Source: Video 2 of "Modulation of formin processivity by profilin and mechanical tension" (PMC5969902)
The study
The authors use purified proteins in a microfluidic chamber to follow single actin filaments and measure how long formins mDia1 and mDia2 stay on the growing (barbed) ends under different conditions.

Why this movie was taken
It illustrates a method for studying growth from unlabeled actin, which cannot be seen directly. Filaments grow from spectrin-actin seeds stuck to the glass, with barbed ends free; flow runs left to right. The solution alternates between unlabeled actin (0.3 µM, 50 mM KCl) for 100 s and 15% Alexa 488-labeled actin (0.5 µM, plus 2 µM profilin, 50 mM KCl) for 20 s. Bright signal is Alexa 488-actin; unlabeled segments are dark. After image 5, 11 nM mDia1(FH1-FH2-DAD) is flowed in for 5 s. Single-panel epifluorescence, imaged during the unlabeled phase, one image every 120 s (one per cycle); field 137 × 137 µm. The file repeats frames: about 20 are distinct. No clock or scale bar is printed.

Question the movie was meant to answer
How much does each filament grow per cycle before and after the brief formin exposure, does this change over time, and do filaments differ?

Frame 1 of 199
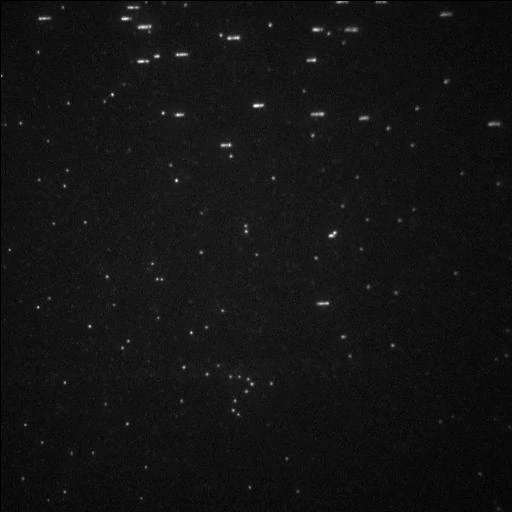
Single actin filaments are growing from spectrin-actin seeds with bare barbed ends, since mDia1 has not been added yet. Each seed holds one end on the glass and flow pulls the filament straight, so all lie parallel with their free barbed ends downstream. Subunits add only at that free end, so material already in a filament should stay in place while new material appears beyond it.

About twenty filaments, mostly near one edge of the field, already carry continuous Alexa 488-actin segments about 2–4 µm long. At known bare-end rates, a 20 s pulse of 0.5 µM actin should add only about 0.3 µm, so most of this label was probably laid down in an earlier labeled step. Several have a small separate spot downstream, as expected if a short unlabeled stretch was followed by a labeled pulse. The many scattered dots are probably other seeds carrying very short filaments, with some stuck actin among them.

The experiment will test how mDia1 changes growth. In other work, its FH2 dimer rides the barbed end and somewhat slows addition of actin alone, while FH1 delivers profilin-actin and speeds growth. Spacing between successive labeled bands will therefore report total growth per cycle, with band width reporting the profilin-actin pulse and the dark gap the unlabeled phase. One frame cannot yet give a rate.

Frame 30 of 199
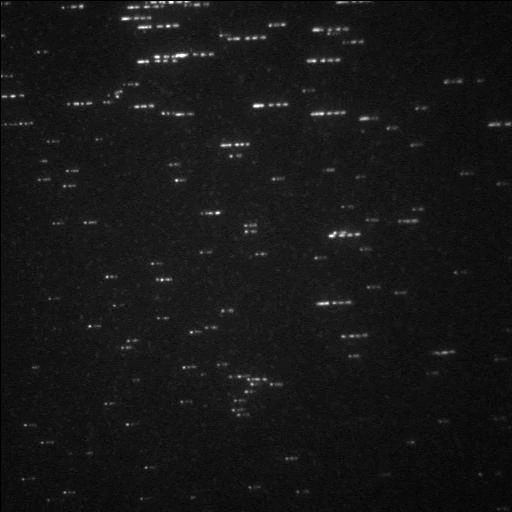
The filaments have gone through three cycles of growth before the mDia1 exposure. Each labeled pulse leaves an Alexa 488-actin band at the free barbed end, and the unlabeled phase adds the dark gap beyond it. Older segments stay put while bands appear only downstream, so band spacing reports growth per cycle. Most of the scattered dots prove to be seeds, each now with its own short chain of bands.

Filaments already differ. Most short ones gain about 0.8 µm per cycle, as expected for bare ends. Many of those that began with long labeled segments add about 1.5–2 µm per cycle with brighter bands. Length alone does not decide this: one long filament keeps the slow pace, and a few short ones, bare-like at first, speed up to about 2 µm per cycle within these three cycles. Faster growth during the profilin-actin pulse would explain the fast ends, so they perhaps carry formin left in the chamber from an earlier step, but the movie cannot prove it. A few long filaments disappear, probably by breaking or detaching under flow.

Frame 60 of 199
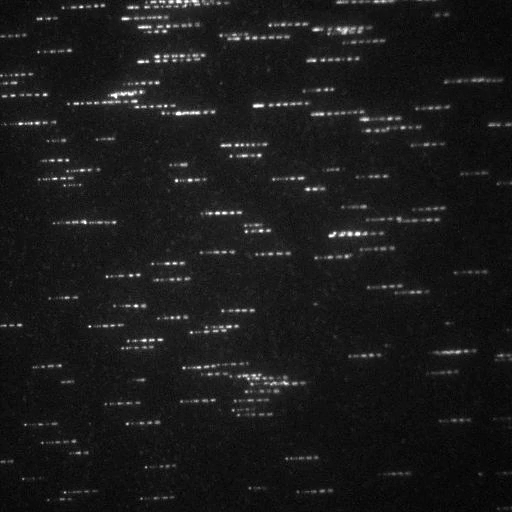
Most bare barbed ends have now captured mDia1, nearly all in the same cycle, and most keep it. Short filaments that gained about 0.8 µm per cycle switch together to about 2 µm by frame 40 and hold that pace through frame 60. This shared step probably marks the 5 s exposure, although frame counting alone would place it one cycle later. Continued fast growth after the formin is washed out fits one mDia1 riding each barbed end processively.

The extra growth probably comes mainly from the labeled pulse, when FH1 delivers profilin-actin. The newer Alexa 488-actin bands are wider, brighter and more widely spaced, while the dark gaps stay short, as expected if mDia1 does not speed addition of unlabeled actin without profilin.

A minority still gain only about 0.65 µm per cycle. Some never sped up, so their ends probably stayed bare. At least two others took one long step at the exposure, and another took two, before returning to the slow pace, so their mDia1 probably left almost at once. A few ends speed up one or two cycles late, perhaps by catching residual formin. Filaments that were fast from the start keep a similar pace. A new filament appears and grows fast immediately, perhaps formin-nucleated or a landed fragment.

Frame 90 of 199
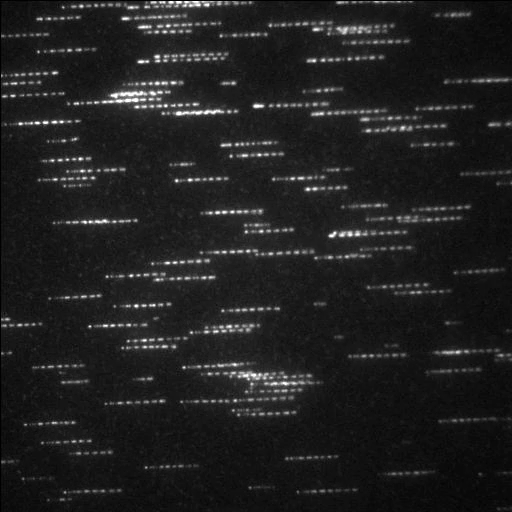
MDia1 stays on most barbed ends through another three cycles, so dimers have now persisted about 10 minutes with no formin added. Most ends still gain about 1.8–2.3 µm per cycle, with bright, regular Alexa 488-actin bands. One dimer probably steps with each added subunit instead of falling off.

Short filaments that never sped up keep adding about 0.65 µm per cycle, consistent with bare ends. More ends that captured formin now lose it. One on the upper right side slows at the start of this interval and another a cycle later, and both then keep the bare pace of about 0.7 µm with dim, crowded bands. At least three more, including a once-fast filament in the upper middle, take a short step in the latest cycle, which needs more cycles to confirm. One long filament near the lower left does not advance at all in that cycle, which simple loss of formin would not explain, because a bare end should still grow.

Several whole filaments vanish, probably because they broke or detached near the seed, where drag tension is highest; the formin at the free end feels almost none. These losses do not report formin release. A few new short filaments also appear and grow.

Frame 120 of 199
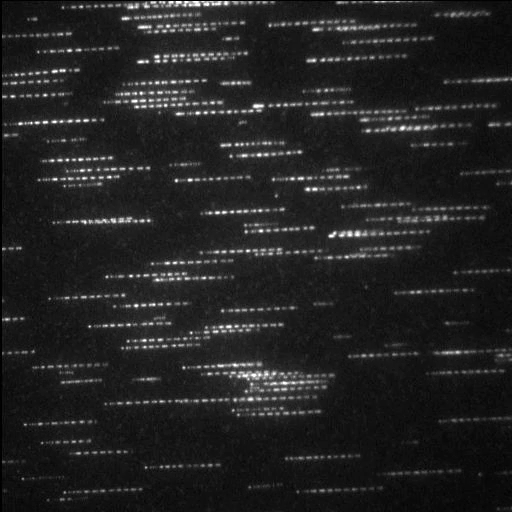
Formin loss is now clearer, and barbed ends are losing mDia1 one at a time. Most still gain about 1.8–2.2 µm per cycle, some 15 minutes after the exposure, so many dimers remain processive. Several filaments that had grown as long as these now add only about 0.6–1 µm per cycle. One in the upper middle of the field gains about 2 µm over three cycles, while its neighbour just downstream gains nearly 5 µm. Both share the same solution and flow, so the difference probably lies at the end itself. The scattered timing fits random dissociation of single dimers, after which profilin-actin adds at the bare-end rate.

Short filaments that never sped up stay near 0.6–0.9 µm. One longer filament near the lower left edge barely lengthens at all. Simple formin loss should leave a bare end that still grows, so this tip is perhaps blocked or stuck. A few whole filaments vanish, which ends their record without reporting formin release.

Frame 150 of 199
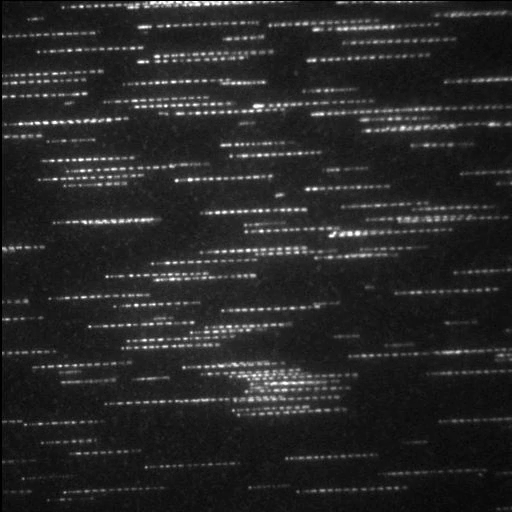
More barbed ends lose mDia1, and the fast-to-slow switch is followed within this interval. One upper-middle filament gains a little over 2 µm in the first cycle, then only about 0.6 µm in each of the next two. The slowed filament noted earlier stays near 0.7 µm per cycle, and its newest Alexa 488-actin bands are dimmer and closer together than its older ones. That is what losing FH1-driven addition of profilin-actin during the labeled pulse should do. Because the slow pace persists and the ends keep growing, formin dissociation explains it better than a brief pause or a blocked tip.

Two ends do the unexpected. The lower-left tip that had stopped gains nothing for most of this interval, then starts to advance again in the last cycle, so its block was reversible. One upper-left filament that had crept along at about 0.7 µm now gains about 2.2 µm per cycle, so it perhaps captured residual formin.

Many filaments, including close neighbours, still add about 2 µm per cycle more than 20 minutes after exposure, so their dimers probably remain bound. Filaments that were always slow keep gaining about 0.65 µm. Several whole filaments disappear while still long, probably by breaking or detaching; these should be censored rather than counted as formin losses.

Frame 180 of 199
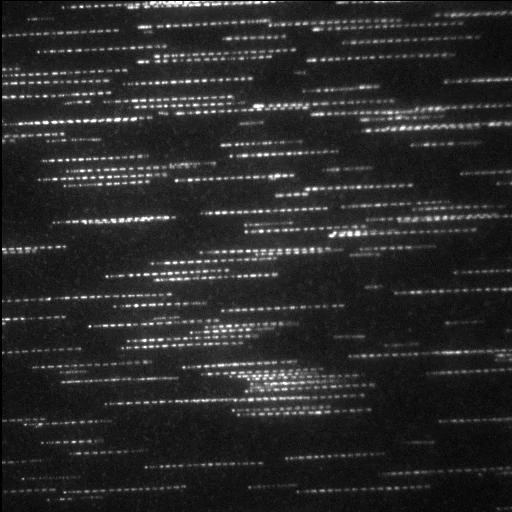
Single mDia1 dimers keep leaving barbed ends, one filament at a time, yet many ends remain processive about 28 minutes after exposure. Most filaments still gain about 2 µm per cycle with regular Alexa 488-actin bands. One filament left of centre gains about 2.3 µm in the first cycle, then only about 0.6 µm in each of the next two, as expected if formin dissociated and left a bare, growing end. Its close neighbours stay fast, so a solution change is unlikely. Other long filaments with a history of fast growth now add only about 0.5–0.8 µm per cycle, so they probably lost formin earlier. The lower-left tip that had been blocked now grows at this bare pace.

Fast growth does not always date from the brief exposure. One upper filament right of centre sped up at the exposure, fell to the bare pace for about nine cycles, and now gains about 2 µm per cycle again, starting with a strikingly bright band. Its end perhaps caught residual formin, or a formin-bearing fragment landed in line with it. A filament near the centre, only about 2 µm long at frame 150, also gains about 2 µm per cycle. A few whole filaments vanish, again ending their records without reporting dissociation.

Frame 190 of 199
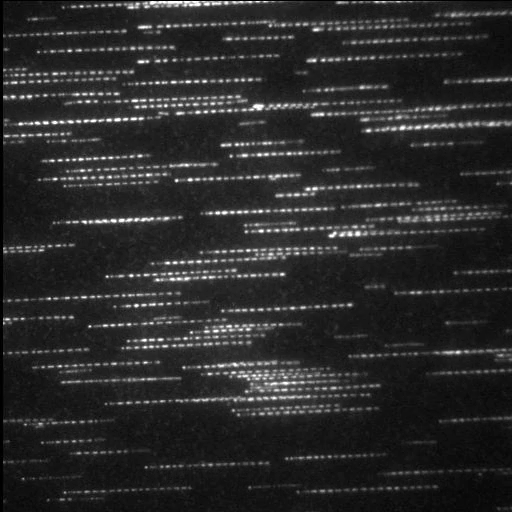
More than half of the barbed ends still carry a processive mDia1 dimer, and one more labeled pulse extends them at the formin rate, about 30 minutes after the brief exposure. In this single cycle most filaments gain about 1.8–2.3 µm. A slower group, including short filaments that never sped up, adds about 0.5–0.9 µm.

Each filament keeps a record of its own history. One long filament above the centre has bright, widely spaced Alexa 488-actin bands near its seed but dim, crowded ones near its tip, and gains only about 0.3–0.5 µm here. Its mDia1 probably left many cycles ago.

Two more long filaments advance only about 0.6–0.8 µm while neighbours stay fast. The one left of centre has now taken three short steps in a row, so formin loss is likely. Its neighbour above the centre began to slow only in the previous cycle, so a pause cannot yet be excluded.

One long filament in the upper part of the field vanishes whole beside a neighbour that keeps growing. It probably broke or detached near its seed, so it should be censored.

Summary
Spectrin-actin seeds hold filaments under flow while subunits add at their free barbed ends. Each pulse of profilin and Alexa 488-actin leaves a band, so band spacing records growth per cycle. For about the first 6 min (frames 1–30), most short filaments gained about 0.8 µm per cycle, as expected for bare ends. Between frames 30 and 40 (about 6–8 min), most switched together to about 2 µm, which probably marks the mDia1 exposure. From known chemistry, FH1 probably speeds profilin-actin addition during the pulse, while unlabeled actin without profilin gains no such boost. The switch persisted after formin left the solution, as expected if dimers ride the ends processively; dwell times of tens of minutes are known from other work [PMC4660058]. Individual ends fell back to about 0.65 µm per cycle, the first within one or two cycles of exposure (by frame 60), then others throughout, probably as mDia1 dissociated. About half of roughly 40 clearly followed ends had slowed by frame 190, about 30 min after exposure. Others vanished whole, probably by breaking or detaching.

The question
Growth per cycle was typically 0.8 µm before mDia1 and 1.8–2.3 µm after (from frame 40). The fast pace stayed nearly constant while it lasted, then individual filaments dropped to about 0.65 µm, a pace that also stayed steady. Filaments clearly differed: some stayed fast throughout, some slowed at scattered times, some never sped up, and some were fast before exposure. The movie answers all three parts clearly in kind, but only partly in number. One image per cycle, overlapping filaments, ends leaving the field and whole-filament losses limit a dissociation rate. Formin is unlabeled, so its presence is inferred from pace.

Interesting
1. Some ends switch from slow to fast long after exposure. One upper-left filament went from about 0.7 to 2.2 µm per cycle from about frame 120. One upper filament right of centre was fast from frame 40, slow over frames 60–150, then gained about 2 µm per cycle from frame 160, with bright tip bands. They may have captured residual mDia1, which would distort residence times. Moderately sure; a filament landing in line is possible, especially for the second, whose first new band is very bright. Test with labeled formin or longer washing.

2. Many initially long, bright filaments grew about 1.5–2 µm per cycle before exposure, and at least three short ones sped up to about 2 µm before the shared step. Together with the late switches, this suggests a little formin was present all along, perhaps from an earlier step. Moderately sure. Test with a fresh chamber never exposed to formin.

3. One fast lower-left filament stopped completely for about six cycles (frames 80–149), then resumed at about 0.65 µm per cycle. Its end was perhaps stuck to the glass or capped, and lost its formin during the block. Sure of the arrest and restart, unsure of the cause. Test by looking for a tip that stops moving sideways with flow, or with labeled formin.

